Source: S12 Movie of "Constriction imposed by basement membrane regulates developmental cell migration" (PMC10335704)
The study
The egg chamber contains germline cells (nurse cells and an oocyte) enclosed by a single layer of follicle cells, which is itself wrapped in a basement membrane. The authors change the levels of basement membrane components and examine the mechanics of the enclosed cells and the migration of a cell group, the border cells, between the nurse cells.

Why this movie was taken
It is one of the laser ablation experiments used to probe tension at cell-cell contacts, here on the apical side of follicle cells (the side facing the germline) in stage 9 egg chambers. A UV laser pulse is aimed at one bond between two follicle cells in each panel. Left: control (Resille-GFP-tjGal4). Right: laminin-depleted (Resille-GFP-tj>LanB1RNAi, RNAi against Laminin B1 in all follicle cells). Resille-GFP marks cell membranes, shown in white. Images are 0.5 s apart; the printed clock runs from 0.00 to 13.50 sec. The methods state imaging from 3 s before to 10 s after the pulse. Scale bar 5 µm.

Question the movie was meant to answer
How do the cut bond and its vertices behave after ablation, and does this differ between control and laminin-depleted follicle cells?

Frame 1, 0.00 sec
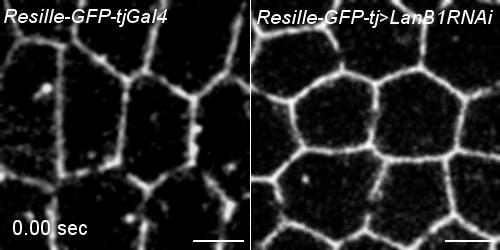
The follicle cells form a one-cell-thick epithelium around the germline. Their apical faces press against the germline, and their basal faces sit on a basement membrane in which laminin is a core component. In epithelia like this, actomyosin pulls along the apical adherens junctions, and neighbouring bonds and cell pressure balance that pull where three cells meet. Cutting one bond removes its share of the load, so the initial speed at which its vertices separate reports tension relative to local drag. Depleting laminin on the basal side therefore asks whether matrix mechanics reach the opposite, apical surface.

By the stated timing, the pulse is still about 3 s away, and both sheets appear intact and near force balance. Resille-GFP outlines fairly straight bonds meeting mostly at three-way vertices, as expected of contacts under tension. The control cells in view are elongated with patchy, beaded membranes, while the laminin-depleted cells are rounder polygons with smoother outlines. That could reflect altered tension, but also position in the egg chamber, exact stage or focal depth, so one pair cannot decide. Short breaks in the outlines of both sheets predate the cut and are probably membrane dipping out of the focal plane. Shape alone does not give tension; the recoil must test it.

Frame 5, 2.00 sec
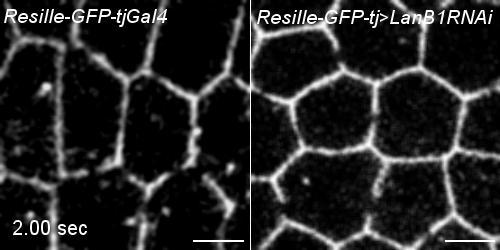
Both follicle cell sheets remain in force balance. Over these 2 s the vertices in the control and the laminin-depleted epithelium hold their positions and no bond snaps open, so there is no sign of the cut yet, in keeping with the stated 3 s of baseline. Stillness does not mean low tension: bonds can pull hard while the pulls at each vertex cancel.

Resille-GFP fades and returns along the lower contacts of the control cells, and the break in one laminin-depleted bond shifts slightly in extent. The vertices at their ends do not move apart, so these are probably membrane weaving through the focal plane, with imaging noise, rather than ruptures. Actomyosin in follicle cells is known to remodel over tens of seconds to minutes, so this baseline should barely drift by itself. A vertex displacement within the first second or so after the pulse can therefore be read as release of stored tension.

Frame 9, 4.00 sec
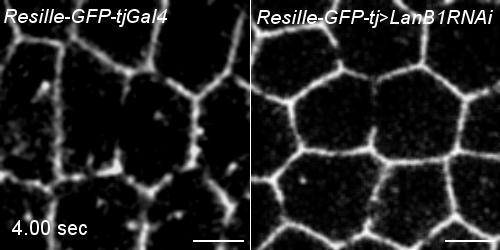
Both follicle cell sheets have now lost one load-bearing contact, and the neighbouring bonds pull its vertices apart. The target bonds are intact at 3.00 s and interrupted by 3.50 s, leaving Resille-GFP stubs at their ends. Bleaching contributes, since the laminin-depleted upper vertex dims with the pulse and a faint line is back along the upper part of that bond by 4.00 s, while the control bond stays empty. The vertices in both sheets also separate, however, which indicates mechanical release.

From 3.00 to 4.00 s the control vertices move apart by about 1.4 µm and the laminin-depleted ones by about 0.7 µm, well above the jitter before the pulse. Relative to bond length this is about 17% against 11%. Both apical bonds were therefore under tension. Initial recoil speed is used as a tension readout when drag is comparable (PMC10366990), so the roughly twofold faster control recoil fits higher tension. With one pair and an uncertain cut in the depleted cells, it cannot yet show that laminin loss lowers tension.

More distant vertices move by only about 0.1 to 0.4 µm, so the release is largely local so far, probably because viscous drag limits its spread. The older break in the lower laminin-depleted bond partly fills in, supporting a focal-plane explanation.

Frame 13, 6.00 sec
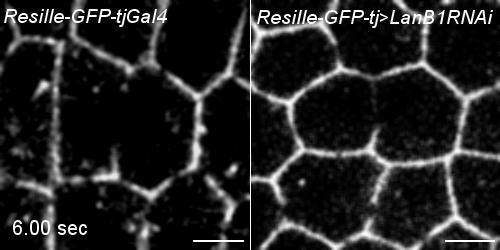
The control follicle cells are still relaxing after losing the bond, while the laminin-depleted cells relax much more slowly. Between 4.00 and 6.00 s the control vertices separate by a further 1.1 µm or so, about 0.5 µm/s, and both move outward as the contacts beside them are pulled flatter. The laminin-depleted vertices gain about 0.35 µm, small but above the baseline jitter. Both recoils are slower than in their first second, as expected when stored tension drains against viscous drag and the remaining bonds reach a new balance.

The two control cells also widen across the bond axis, by about 0.5 µm, and a small Resille-GFP punctum inside the cell on the right of the cut slides about 0.9 µm away from it, further than the contact behind it. The release therefore probably involves the apical cortex between the junctions, not only the junctional line. The larger control recoil fits higher apical tension, but longer bonds, softer surroundings, a wider laser wound or a less complete cut in the depleted cells could also produce the difference. The faint Resille-GFP line along the depleted bond is much dimmer than before the pulse but no longer absent, so the membrane may be bleached rather than fully severed. The control's upper stub flickers down to a punctum, which cannot be read as steady retraction. Neither bond shows convincing repair.

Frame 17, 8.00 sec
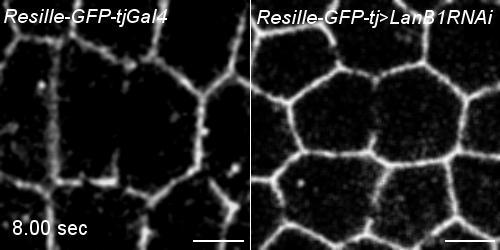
The control follicle cells keep creeping apart where the bond was lost, but more slowly, while the laminin-depleted cells approach a new balance. Between 6.00 and 8.00 s the control vertices separate by roughly 0.75 µm, against about 1.1 µm in the previous 2 s. Both vertices move outward, and the contacts beside the lower one are now almost straight. The next vertex along that lower edge has shifted outward by about 0.4 µm, and the side contacts of the two cells move away from each other by a similar amount. Unloading is therefore spreading into neighbouring contacts in all directions, probably as slow viscoelastic relaxation. The left-hand contact looks broader and the upper contacts are fading, which began only after the cut, so a tilt of the sheet out of the focal plane may contribute.

The laminin-depleted vertices still gain about 0.2 to 0.3 µm. Resille-GFP is brighter at their upper vertex at 7.50 and 8.00 s, but patchy signal along the bond does not establish repair. The larger control displacement fits greater stored tension, although late creep also depends on viscosity and surrounding stiffness; the initial recoil remains the better tension readout.

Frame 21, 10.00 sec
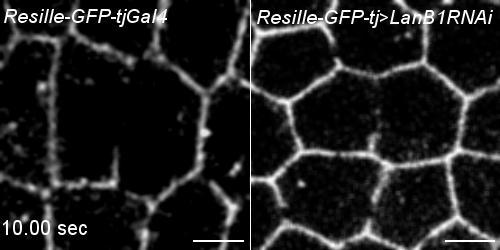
The control follicle cells are still yielding around the lost bond, at much the same pace as before: the vertices separate by roughly 0.7 µm in these 2 s. Most of this now comes from the upper vertex, which is drawn away from the cut as its flanking contacts flatten. The next vertex along the lower edge shifts outward by about 0.4 to 0.6 µm, and the two cells widen by another 0.4 µm as their side contacts move in opposite directions. A punctum inside the cell on the right also keeps sliding away from the cut. These opposed movements support a spread of unloading through the network and across the apical surface, probably by viscoelastic creep, and rule out drift of the whole sheet as the main cause; cell movement or focal tilt could still contribute.

The laminin-depleted cells hold nearly the same balance, with any further opening about 0.1 µm. The brighter Resille-GFP at their upper vertex at 8.00 s dims by 8.50 s, returns at 9.50 s and dims again, so it is not steady regrowth. The line along the old bond is nevertheless slightly brighter than just after the pulse, which may be membrane marker diffusing back into a bleached stretch. Lower stubs persist in both sheets, and neither bond visibly re-forms. The contrast in late creep may reflect stiffness, viscosity or cut completeness as well as tension.

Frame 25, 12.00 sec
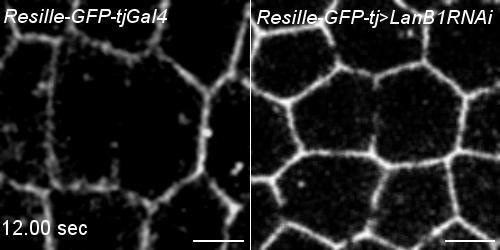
The control follicle cells are still giving way around the lost bond, nearly nine seconds after it was cut, but the opening is slowing. Their vertices separate by roughly another 0.5 µm, against about 0.7 µm in the previous 2 s. Both vertices contribute, and the contacts on either side of the opened area each move outward by about 0.2 µm, in opposite directions. Simple drift of the whole sheet therefore cannot explain the opening. Slow viscoelastic yielding of the junctional network is likely, although cell movement or focal tilt could add to it, since control Resille-GFP is also becoming fainter and patchier, most of all in the upper and left-hand contacts.

The laminin-depleted vertices do not move measurably. Their upper Resille-GFP stub comes and goes and is clear again from 11.00 to 12.00 s, and the control's lower stub varies in length from moment to moment, so neither shows steady regrowth or retraction. The depleted bond carries a faint line at about a fifth of its brightness before the pulse, while the control bond carries none. Bleached but continuous membrane, and hence incomplete severing, remains an alternative to lower tension.

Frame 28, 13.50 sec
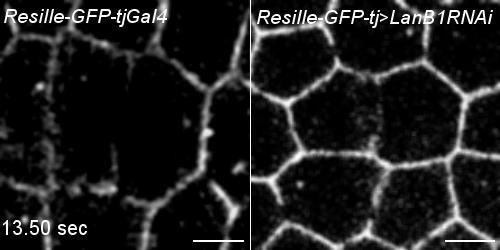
The control follicle cells are barely yielding by the end of the movie, about ten seconds after the cut: their vertices separate by roughly another 0.2 µm in 1.5 s, near the limit set by the patchy membrane but in the same direction as before. The laminin-depleted cells stay at their new balance.

The gap in Resille-GFP in the control contact just right of the lower vertex is prominent again. It has opened and closed repeatedly since before the cut, and the vertex does not spring away from it, so it is membrane leaving the focal plane rather than a second rupture. The control stubs sharpen along the old bond line without bridging it. In the depleted cells a faint, curved line briefly spans much of the old bond at 12.50 s and breaks up again by 13.00 s. Diffuse signal beside it probably comes from tilted membrane, so neither sheet shows established repair.

Overall, the control bond opens by about 5 µm and the depleted one by about 1.6 µm, less than half of that within its first second. The control's first-second recoil was also about twice as large. This fits lower apical tension without laminin, but cut completeness is uncertain, so many repeated ablations are needed.

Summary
Follicle cells form an epithelial sheet whose apical contacts carry tension, in other epithelia generated largely by junctional actomyosin and balanced at vertices by neighbouring bonds and cell pressure. Both sheets held steady from 0.00 to 3.00 s, so little drift preceded the cut. By 3.50 s the target bonds were interrupted, and by 4.00 s their vertices had separated: about 1.4 µm in the control and 0.7 µm in the laminin-depleted cells. Both bonds were therefore under tension.

The sheets then diverged further. Control vertices kept separating to 13.50 s, from about 8.3 to 13.5 µm apart, at a falling rate, while flanking contacts flattened and surrounding vertices moved outward on every side. The two cells beside the cut gained roughly half again in apical area. Unloading thus spread through the network, probably by viscoelastic yielding, although focal tilt may contribute. Laminin-depleted vertices went from about 6.1 to 7.7 µm, settling by about 8 to 9 s, and their two cells gained only about a sixth in area. Stubs came and went; neither bond clearly re-formed, but faint Resille-GFP returned along the depleted bond.

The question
Partly answered. The cut bond lost its continuous Resille-GFP signal and its vertices moved apart in both genotypes (3.00 versus 4.00 s). The first-second recoil, the better tension readout, was about twofold larger in the control (17% against 11% of bond length). The final opening was about 5 µm, or 60%, in the control and 1.6 µm, or 27%, in the depleted cells (0.00 versus 13.50 s). Frames at 8.00 and 10.00 s show the control still opening while the depleted cells barely change. Both early and late measures fit lower apical tension after laminin loss. However, bond length, drag, stiffness, wound size and cut completeness could differ. One bond per genotype cannot establish the effect.

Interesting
1. The control apices expand in all directions, not just along the cut bond. The two cells widen by about 2 µm across the bond axis, and small Resille-GFP puncta inside them slide away from the cut by about 1.5 to 3 µm, further than the contacts behind them; the depleted pair widens by only about 0.4 µm. Releasing one line of tension should not by itself do this, so the pulse may also have released the medial apical cortex. In Xenopus epithelium, medial-apical actomyosin shapes the recoil after a junction is cut (PMC6424563), and younger follicle cells have medio-apical myosin pulses (PMC5805408). Laminin loss might then lower medial as well as junctional tension. Moderate confidence; focal tilt or a larger wound could contribute. Test with myosin and E-cadherin reporters, z-stacks and cuts placed mid-apex.

2. The depleted bond goes almost dark at 3.50 s, then regains a faint line, up to about a fifth of its original brightness, while its lower stub dims by about half and the side walls barely change. The control bond regains nothing. Marker diffusing along continuous membrane would explain this, and the upper junction also stays bent toward the cut. Residual cortex may still bear load, so low tension could be overestimated. However, the depleted bond in the companion basal ablation movie also regains signal, so recovery may be common. Moderate confidence. Test with a second pulse on the same bond, an actin reporter and a bleach-only control.

3. The control opening relaxes with a time constant of about 5 s, the depleted one about 2 s. In a simple spring and dashpot picture, lower tension alone would shrink the recoil without speeding its settling, so stiffness or viscosity may differ too. Laminin depletion softens the basement membrane at stages 5 to 8 (PMC5507772), but how that reaches the apical side is unknown. Low confidence. Test by fitting recoil curves from many length- and orientation-matched cuts, with longer imaging and myosin inhibition.

